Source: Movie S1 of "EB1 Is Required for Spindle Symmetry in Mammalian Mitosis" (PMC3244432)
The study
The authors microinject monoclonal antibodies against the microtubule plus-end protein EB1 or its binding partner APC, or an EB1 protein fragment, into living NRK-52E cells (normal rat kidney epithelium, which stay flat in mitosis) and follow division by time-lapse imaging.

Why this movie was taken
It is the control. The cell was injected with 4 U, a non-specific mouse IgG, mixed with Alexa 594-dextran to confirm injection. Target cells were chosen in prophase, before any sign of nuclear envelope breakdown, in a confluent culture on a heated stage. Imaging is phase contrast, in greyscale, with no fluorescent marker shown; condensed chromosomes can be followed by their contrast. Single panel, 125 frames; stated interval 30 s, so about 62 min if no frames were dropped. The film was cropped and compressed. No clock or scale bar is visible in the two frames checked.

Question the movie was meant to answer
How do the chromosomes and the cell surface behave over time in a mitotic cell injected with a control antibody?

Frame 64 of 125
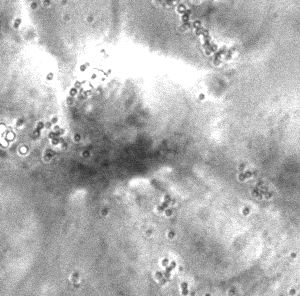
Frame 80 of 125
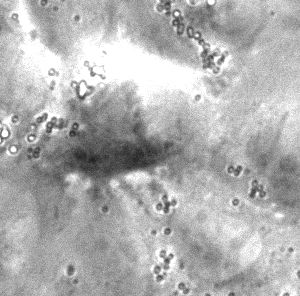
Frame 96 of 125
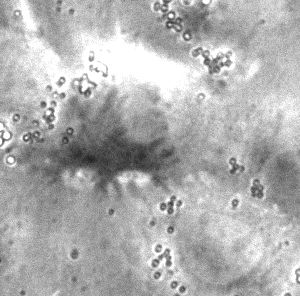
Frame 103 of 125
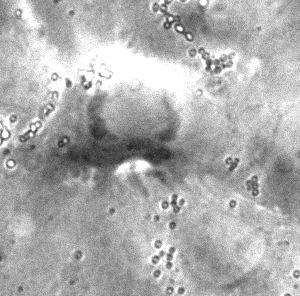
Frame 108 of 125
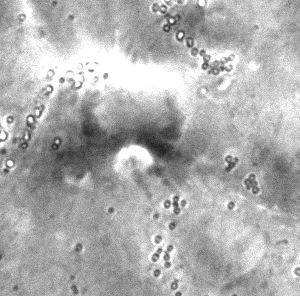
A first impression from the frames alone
The furrow grows out of an indentation that formed about 20 minutes before anaphase. Seen: a pale bay appears at this margin around frames 54-57, persists through metaphase, sharpens at about frames 100-103, and becomes the ingressing notch with no visible break in continuity. Known: furrow position is normally set after anaphase onset by the spindle midzone and asters through RhoA. Inference: a metaphase cortex already indented, or poorly adhered, near the equator may bias which side ingresses first. The alternative is coincidence, because the bay happens to lie level with the plate. One cell cannot separate these.

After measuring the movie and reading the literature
Cleavage furrow reuses one of two earlier gaps
In one control cell the lower edge opened two clear pale gaps beside its neighbour about 20 minutes before the chromosomes separated, and only the gap nearer the middle of the cell later became the cleavage furrow; whether the gap helped to place the furrow is untested.

What cannot be decided comes first. Whether a gap in the cell edge helps to place the furrow needs many control cells, scored for gap position and first side of ingression. These movies do not allow it: the sequence is seen in this control cell and clearly in 1 of 4 other scorable movies, an EB1-antibody cell. A C-APC 9.9 cell is a partial match, an ALI 12-28 cell furrows with no earlier focal gap, and the GST control shows none, though particles obscure its edge.

What is seen is plain. As this flat kidney cell enters mitosis its lower edge retreats and leaves pale gaps between dark tongues. The gap described by the first reader is real. It is present by frames 50-57, 18-21 minutes before chromatids part at frames 94-96, and the furrow forms there.

But only one of two clear metaphase gaps became the furrow. The other, about 50 pixels to the left, retreated further, 39 against 16 pixels, then faded after anaphase. A still earlier gap closed. The equatorial edge stood still for about eleven minutes, and its gap shrank and broke up at frames 87-97, before moving inward about five times faster. Bay formation was not slow furrowing; two events share a place.

Further checks cut both ways. The bay side did move first and about twice as far as the upper side, 46 against 25 pixels, though the halo makes the upper trace noisy. Yet pale gaps covered about half to three quarters of the lower edge in metaphase, so meeting one by chance is likely. And the authors' plate outline in Figure 4A, apparently this cell, points to the bay's right end rather than its centre.

The ordinary reading is that rounding made the gaps and the anaphase spindle chose where to cut. The cause is inferred; nothing molecular was imaged.

The paper prints both bays in Figure 3A without comment, and the passages searched do not discuss them. Similar gaps appear in Figure 6A. The nearest paper opened, PMC4949487, shows that adhesion makes furrows uneven from top to bottom. What remains new is small: a lateral gap, in one control cell, later taken over by the furrow. I found no earlier report, within title-and-abstract searches.

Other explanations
(1) A gap at the equator biases which side furrows first: about 15% as a real contributing cause; it can coexist with the best explanation. Needed test: gap position against side of first ingression in many control cells; it cannot be run on these movies. For: in this cell the bay side moves first and about twice as far, 46 against 25 px; S2 repeats the order; the Figure 6A stills look similar. Against: only 1 of 4 other scorable movies is a clear repeat, and that is an EB1-antibody cell; 1 of 2 bays here did not furrow; gaps cover about half or more of the lower edge.
(2) Coincidence of position with no influence: the default within the best explanation, and favoured by the coverage figure.
(3) A pre-anaphase contractile band at the equator: about 3%. Against: equal bay off the equator, 11 min still.
(4) Bay closes and a new notch opens: about 5%. It fragments at frames 87-97, but a pale edge persists.
(5) Halo or focus effect only: about 2%; edges move independently of brightness steps.

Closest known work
PMC4949487 (passages opened) is the nearest I opened: in HeLa and MDCK, substrate adhesion makes the furrow ingress unequally, and adhesions beneath it disappear just before ingression. Same: local adhesion shapes which face ingresses. Differs: top versus bottom, no lateral gap before anaphase. Left as new: only the description, in 1 control cell, of a lateral metaphase gap later occupied by the furrow.
PMC4910015 (abstract opening only): edge retraction in rounding correlates with spindle axis, not furrow side.
PMC10104879, PMC9106588 (abstract openings only): adhesion loss and retraction fibres at mitotic entry.
PMC12013513 (abstract opening only): unilateral furrowing through anillin in C. elegans.
PMC9016623 (abstract opening only): unilateral Dictyostelium furrows at aster-free border zones.
Seven searches found no report of metaphase gaps predicting first ingression; titles and abstracts only.

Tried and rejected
First kymographs used wrong x positions and were redone. The edge tracker is unreliable on the dark tongue between bays and at x 155-165 after frame 87, so no concavity depth is given. Chromatid minima at frames 104-110 jumped to other edges. Threshold area after frame 88 sometimes picked a fragment below the bay, so fragmentation is judged mainly by eye. In S2 the gap tracker missed the gap at most frames up to 68 and jumped at frames 88-98; it supports only growth from 64 to 399 px over frames 70-86. The upper-edge track at x 132-142 locked on to another edge at frames 73-89. Pre-anaphase furrow specification was rejected.

